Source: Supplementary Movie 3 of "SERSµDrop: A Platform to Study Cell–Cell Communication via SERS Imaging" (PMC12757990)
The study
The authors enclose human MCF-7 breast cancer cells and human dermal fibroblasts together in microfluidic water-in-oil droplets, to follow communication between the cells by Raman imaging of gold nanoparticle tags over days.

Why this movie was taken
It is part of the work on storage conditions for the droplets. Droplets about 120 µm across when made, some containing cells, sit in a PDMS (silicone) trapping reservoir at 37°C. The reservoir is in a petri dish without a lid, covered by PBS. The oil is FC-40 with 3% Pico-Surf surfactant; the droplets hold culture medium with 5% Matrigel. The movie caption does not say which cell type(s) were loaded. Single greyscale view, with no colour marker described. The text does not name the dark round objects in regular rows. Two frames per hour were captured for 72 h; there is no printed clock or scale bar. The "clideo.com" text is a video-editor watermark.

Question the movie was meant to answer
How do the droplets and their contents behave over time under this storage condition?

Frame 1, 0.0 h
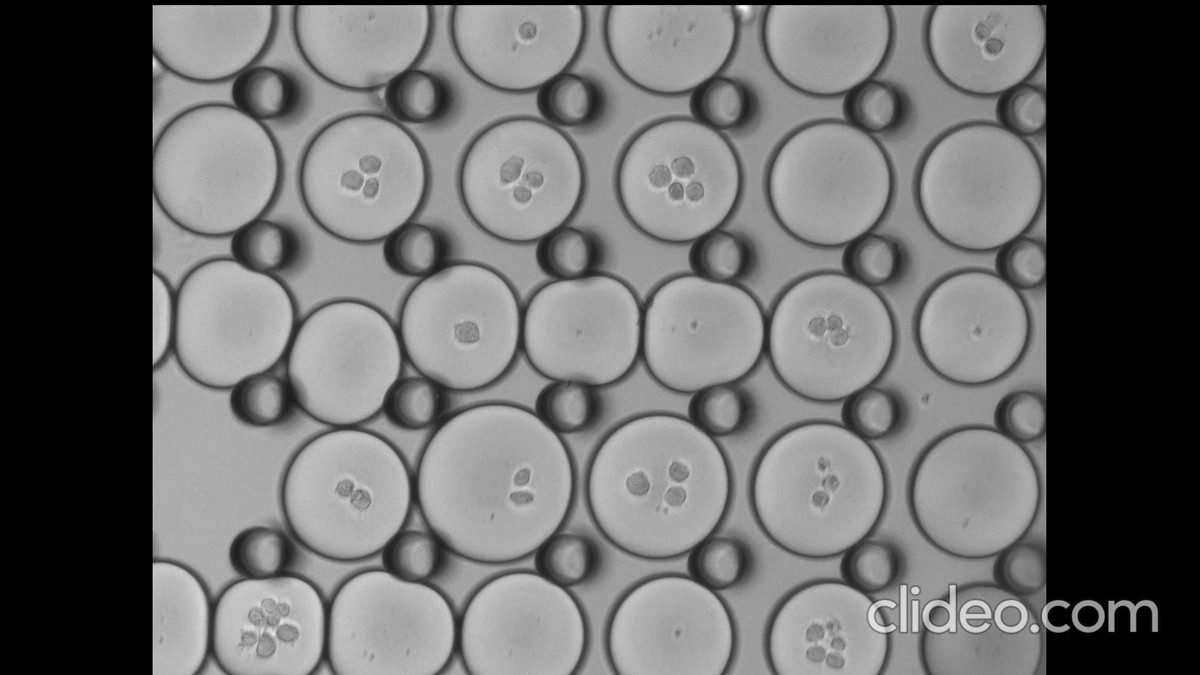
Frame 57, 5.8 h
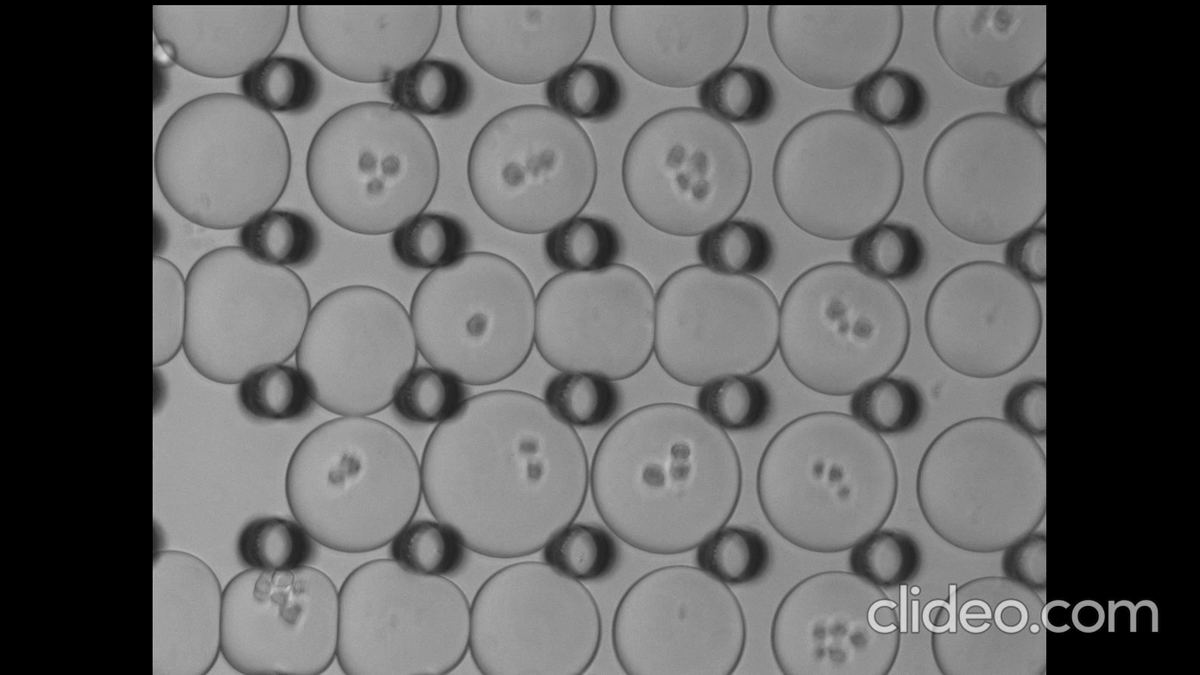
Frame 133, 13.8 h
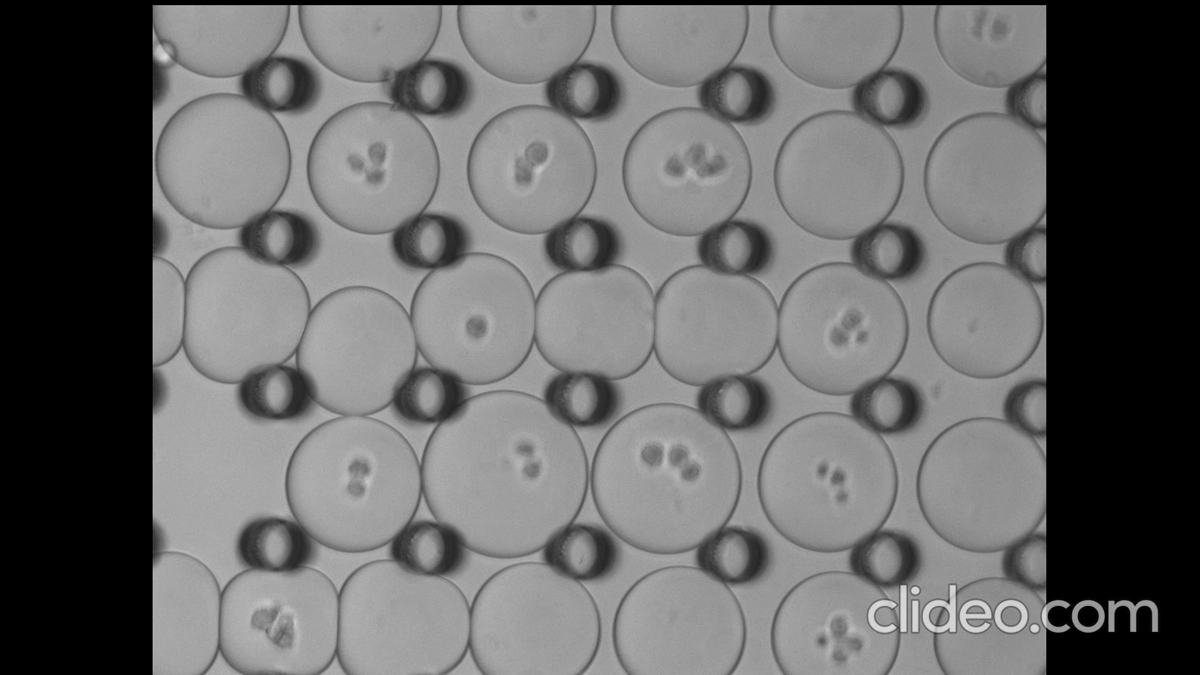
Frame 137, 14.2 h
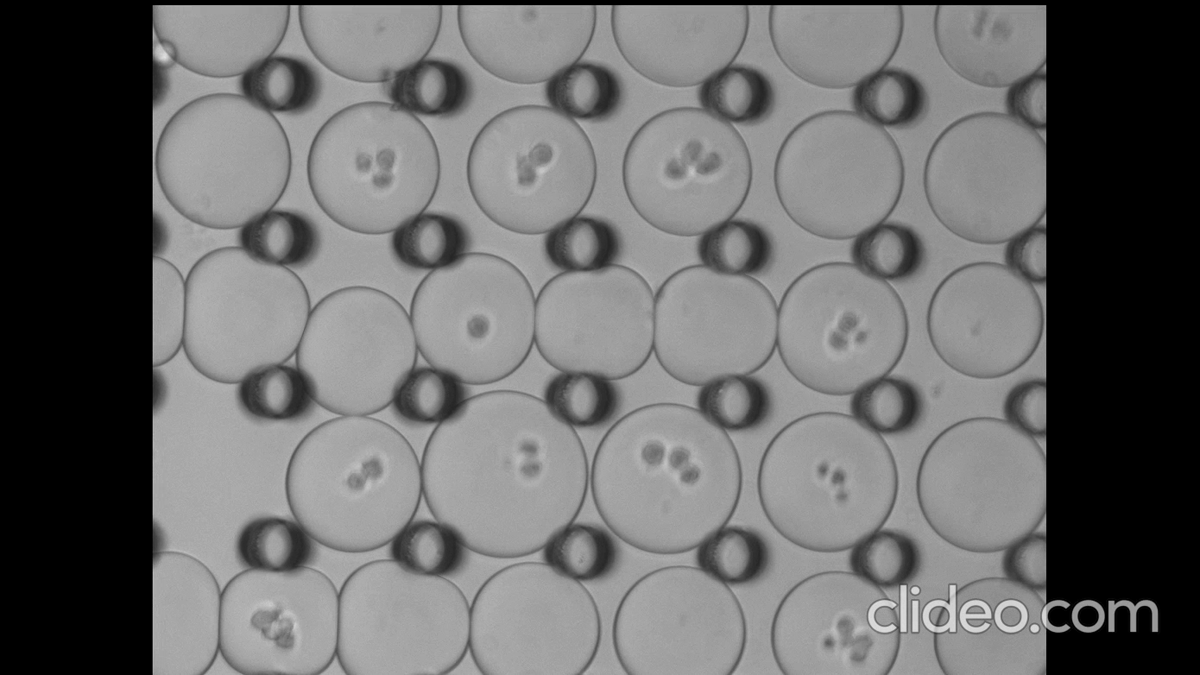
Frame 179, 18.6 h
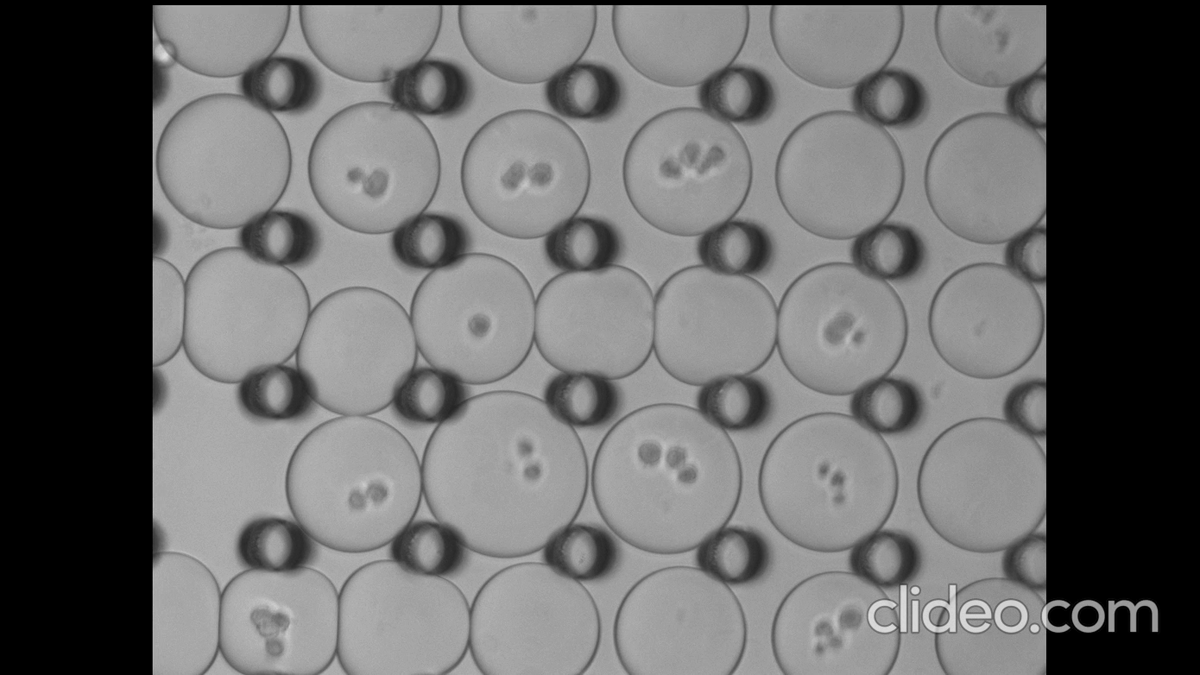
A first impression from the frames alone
A speck in a droplet without cells also wanders, so droplets can stir their contents without cell forces. Seen: from 0 to 19.8 h this droplet stays nearly in place with no visible cell, yet its single sub-cellular speck takes different positions around the centre. It lies to one side near 8 h, to the opposite side by 10-12 h, and clearly lower at 19.8 h, in the step when several cell groups also jump. A similar speck in the oil outside stays put, so the imaging field is not simply shifting. Inference: settling, slight tilt, interfacial (Marangoni) flow or thermal flow can move contents without cells. The notes left cell activity versus internal flow open, and this built-in tracer moves weight towards flow, at least for translation. It does not exclude cell forces for reorientation, where groups differ from each other.

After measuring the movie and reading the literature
A speck wanders inside a cell-free droplet
In 2 of 2 droplets with no visible cell whose speck could be tracked, the speck moved about for hours while a speck in the oil outside stayed put, so contents of these droplets can move without cells, but the movie does not show that a stirring flow moves them.

Can the contents of a stored droplet move without cells pushing them? In 2 of 2 droplets with no visible cell and a trackable speck, yes. What drives the motion was not tested: images are half an hour apart and no beads, fixed cells or inhibitors were used.

In the right-hand droplet of the third row, one small speck wanders around the centre for 20 h. Relative to the fitted outline it is right of centre at 8.2 h (+13.5 px), left at 10-12 h (-11 to -14.5 px) and 30 px below at 19.7 h. Between 2.2 and 18.7 h its median step is 4.8 px, against 0.4 px for a speck in the oil; pillars and outline hardly move. A second cell-free droplet behaves similarly until its speck fades. Two more had specks too faint to track. The observation is confirmed.

The first reader moved from this to internal flow. That is possible but not shown. The speck's steps have no steady direction and match 0 of 9 cell groups, although an injected half-size shared motion was recovered in 8 of 9. This speaks against flow or tilt shared between droplets, not against a slow flow private to each. A confined random walk reproduces the steps up to 18.7 h, but a randomly changing flow could too.

The omitted rival is Brownian motion. A small particle needs no flow to wander; in water a 3 um sphere, if free, would move tens of um in half an hour. The evidence against the simple form is that the fitted diffusion is 21-117 times too slow for water and the memory lasts about 3 h. Drag in Matrigel or contact with the interface might explain that, but is inferred; the paper calls the medium liquid-like, and I could not see its viscosity plot. I therefore hold slowed thermal motion at about 50% and local flow at about 25%.

The 25 px step at 19.7 h lies outside the random walk (0 of 3,000 simulations). Two of nine groups made their largest step then; three did one step earlier, the small trio in both. Neighbouring droplets start to shift at this time and the array repacks at 20 h, so mechanical disturbance is likely.

For the cells, the speck is an imperfect tracer, being smaller and probably lighter. It shows that translation without cells is possible, but not how much to expect for cells, nor anything about their rotation.

The source passages and figures seen do not report the wandering. The nearest opened paper describes a much faster vortex in a microlitre drop. The value is as a caution: inert beads in empty droplets, imaged every few seconds, would separate diffusion from flow.

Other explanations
1. Slow, unsteady flow within each droplet (Marangoni, thermal, pervaporation), the first reader's view; about 25%. For: hours-long position memory; water is lost through PDMS; the speck is too slow for simple Brownian motion in water. Against: no steady direction; no shared motion; droplet radius changes <1% between 2 and 20 h. Not excluded: a random-walk fit also fits a randomly changing flow.
2. Rotation of the droplet or its skin carrying a stuck speck; about 10%. Not testable with one speck.
3. Shared tilt or stage motion from 0 to 18.7 h; about 5%. Against: oil speck and pillars still; mixed-sign position correlations. For: 4 of 9 groups reach p<0.05 in position (lone cell +0.32, small trio +0.24, large trio -0.52, row-2 group -0.52), but two are negative, which a common tilt would not give.
4. Motile organism; about 5%. Against: a single speck with no directed run or visible increase; not tested by stain.
5. Focus or lens artefact; about 5%. Focus changes in the first 2 h, but afterwards the outline is constant while the speck moves tens of px.
Separate event: for the 19-20 h jumps a mechanical or oil-flow disturbance is likely, since neighbouring droplets shift from frame 183 and the array repacks at frame 193. With these steps included, weak common-mode vector motion appears (mean r 0.038, p=0.02).

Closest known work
Nearest opened: PMC7918038 (passages): 10 um beads circulate in a 5 uL evaporating droplet on a superhydrophobic surface at up to about 0.15 mm/s, modelled as thermal Marangoni flow. Same: particles move in a droplet without cells. Differs: air, far larger, vortex-like; here slow, non-persistent, in oil. What is left as new is only this example in a Matrigel-loaded storage droplet.
PMC12757990 (source, passages): same movie; says the medium permits movement; does not report it in cell-free droplets.
PMC4657871 (opened, passages): T cells with dendritic cells in droplets; says droplets permit directed and random motility. Differs: no inert-particle control in the passages read.
PMC8304737 (abstract only, not opened): internal flow rotates an encapsulated cell in a moving droplet.
PMC6427369 (abstract only, not opened): rotational Brownian motion of beads to measure micro-volume viscosity.

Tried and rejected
Oil speck first mis-tracked onto a pillar halo; redone with a tight window. Late bottom-row speck discarded as depth fell to 2-8. Middle third-row specks: tracker caught a pillar edge or noise; not counted. Step-size links between the speck and one pair (rho 0.39, p=0.03) and one row-2 group (0.37, p=0.04; all steps) are uncorrected among ten comparisons and the vector steps show no match. The injected control failed for one row-2 group (p=0.14), so that comparison is uninformative. Plain Brownian motion in a water-like liquid rejected because the speck is too slow. Literature searches gave no direct match; they cover titles and abstracts only.

